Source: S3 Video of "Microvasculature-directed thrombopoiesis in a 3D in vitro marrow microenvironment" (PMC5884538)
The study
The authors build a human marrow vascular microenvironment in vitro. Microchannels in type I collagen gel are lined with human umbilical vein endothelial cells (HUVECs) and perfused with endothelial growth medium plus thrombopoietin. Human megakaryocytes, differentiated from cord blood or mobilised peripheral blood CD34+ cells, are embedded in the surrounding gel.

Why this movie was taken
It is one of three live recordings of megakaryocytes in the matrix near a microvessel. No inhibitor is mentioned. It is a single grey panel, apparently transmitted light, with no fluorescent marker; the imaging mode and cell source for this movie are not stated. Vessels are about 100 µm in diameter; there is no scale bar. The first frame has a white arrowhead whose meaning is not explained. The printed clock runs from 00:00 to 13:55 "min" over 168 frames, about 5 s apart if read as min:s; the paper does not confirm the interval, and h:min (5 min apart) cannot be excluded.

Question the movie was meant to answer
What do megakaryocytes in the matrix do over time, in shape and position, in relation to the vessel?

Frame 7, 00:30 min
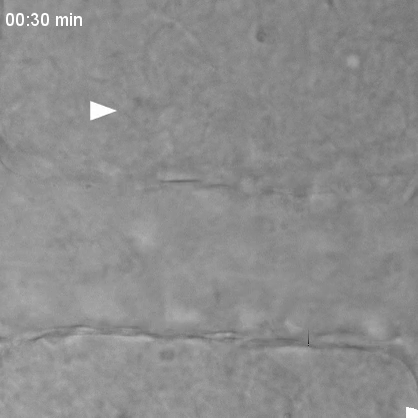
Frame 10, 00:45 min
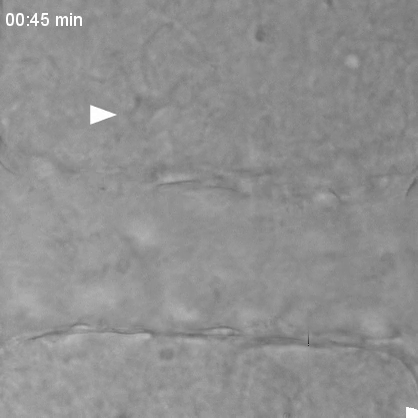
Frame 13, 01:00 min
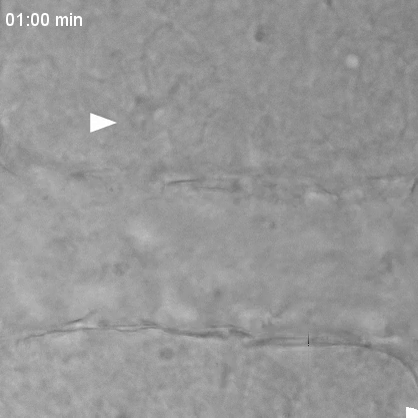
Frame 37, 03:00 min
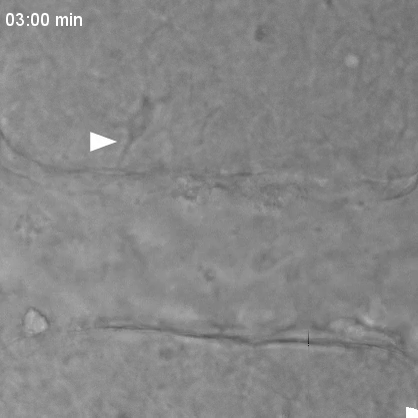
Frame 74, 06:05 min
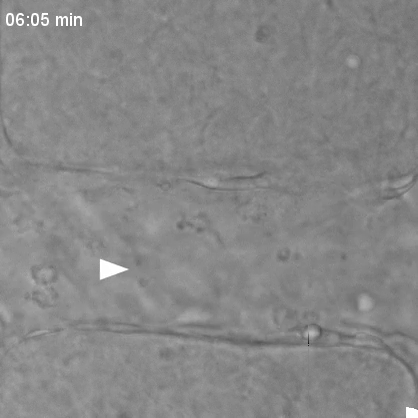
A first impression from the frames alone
Whole megakaryocyte passes the endothelial line, front first and tail last, instead of sending only a proplatelet. Frames: the marked cell's process reaches the wall at about 03:20, a tip lies on the lumen side by about 03:55 while the body is still in collagen, and the gel is empty by about 04:40. No part remains behind. Established knowledge: marrow megakaryocytes usually stay outside the sinusoid and send protrusions through, so intact entry is uncommon. Inference: actomyosin-driven transmigration, perhaps because cultured megakaryocytes or HUVEC walls lack a restraint present in marrow. In projection, the cell could instead have passed above or below the channel edge inside the gel.

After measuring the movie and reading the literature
A whole platelet-forming cell squeezes into a vessel
In one filmed cell, presented by the authors as a human megakaryocyte, the whole visible body leaves the collagen and passes the vessel-wall line, thin front first and tail last, in about 45 minutes; the source paper already says such cells enter, and the flat image cannot prove that this one reached the vessel's inside rather than sliding under its lining.

Megakaryocytes in marrow usually stay outside the sinusoid and push protrusions through its wall. The first reader saw the marked cell in this movie pass the endothelial line entirely, front first and tail last. In projection that is right, for 1 of 1 marked cell. The test that would prove luminal entry, a z-stack with endothelial and megakaryocyte markers, cannot be run on this movie.

One spindle-shaped cell can be followed through every frame of the passage. Its front is on the lumen side by about frame 47-48 while its body is still in collagen; the tail reaches the wall at frame 55. Gel-side area falls from 732 px at frame 46 to 0 at frame 56, and to 0 by frame 60 at every threshold tried. The vacated gel matches control texture at frames 56-70. Later, from about frame 100, faint signal returns there and at times exceeds the controls; I read it as background change, but a faint remnant cannot be fully excluded. Drift and repeated frames do not explain the event.

S1 is the same cell in the same frames at another focal appearance, so it is not a replicate. Its hour-style clock implies 5 min per frame and a crossing of about 45 minutes. The cell is dark in S3 and bright in S1 before and after crossing (9 of 9 positions), but the contrast afterwards is weak and a similar pair occurs at two of those positions before the body arrives. S2 shows a second cell flat on the wall whose lobes appear on the lumen side within one frame. It supports entry, not the same shape sequence, and its gel never tests clean.

Seen: whole-cell passage of the projected wall. Inferred: luminal entry (about 65%); sliding between endothelium and collagen remains possible (about 30%), since the cell then creeps slowly along a surface. Untested: cell identity by marker, cause and mechanism. Actomyosin drive is doubtful in simple form, because in mice RhoA loss lets entire megakaryocytes enter sinusoids. A missing marrow restraint fits later mouse work on the matrix cage and the source's remark on immature basement membrane.

The result is in the source paper: the S3 caption, the S5 Fig title, Fig 4 and the Discussion all state it. All five main figures were viewed; S5 Fig was not available. What remains is timing and a pause in one cell. Interest is low.

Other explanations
1) Passage over or under the channel, or between endothelium and collagen on its floor or roof: about 30%. For: slow creeping after entry, weak contrast afterwards, no z-stack. Against: lumen-side body continuous with the gel-side body at the wall line; contrast sign kept in both renderings (weak test). Decider: CD31/CD41 z-stack. 2) Only a large protrusion enters and a remnant stays or leaves focus: about 5%. For: late rise of gel texture, scattered S1 pixels at the wall. Against: gel area falls steadily with a moving tail to 0 at all thresholds by frame 60. 3) Not a megakaryocyte (residual progenitor or endothelial cell): about 10%, overlapping the others. For: no marker, slender motile shape. Against: authors' label; sorted cells over 90% CD41a+ for migration experiments, though which preparation was filmed is not stated. 4) Drift or splicing: below 1%. 5) Actomyosin-driven entry: untested. In mice, RhoA loss lets entire megakaryocytes transmigrate and nocodazole prevented transmigration of RhoA-deficient cells; raised megakaryocyte nuclei in Myh9-null lungs are cited. These make simple contractility doubtful but are other species and mutants.

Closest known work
Nearest: PMC5884538 (source; opened): same movie, same finding, same contrast with marrow; what is left is timing from one cell. PMC5481742 (opened at passages): intravital imaging of entire RhoA-null mouse megakaryocytes entering sinusoids while wild-type release proplatelets; same kind of event, but mouse, in vivo, mutant. PMC6211653 (opened at passages): mouse marrow, over 90% of projections are large protrusions; one cell with most of its body and nucleus already in the sinusoid; its list cites Tavassoli and Aoki 1981, 'Migration of entire megakaryocytes through the marrow-blood barrier' (title only). PMC12507435 (opened at passages): loss of beta1/beta3 integrins weakens the matrix cage and intact megakaryocytes enter the sinusoid lumen, rare in controls; fits the missing-restraint idea, in mouse, later date. PMC8063926 and PMC9012751: search-result openings only, protrusions across the sinusoid wall and myosin IIA-dependent linear podosomes.

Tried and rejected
S1 as a replicate: rejected, same event. S1/S3 as a quantitative z-stack: rejected; plane spacing unknown, and the contrast-sign control shows only weak support after crossing. Automatic thresholds inside the lumen include moving endothelial texture, so only their onset is used. Sign averages of the automatic gel mask in S1 are small (+0.7 to +2.5 in frames 46-52) because bright and dark edges cancel. Kymograph along the cell axis agrees with the order but includes wall and overlay contributions. S2 residue test failed to show clearance and cannot be counted for the claim.

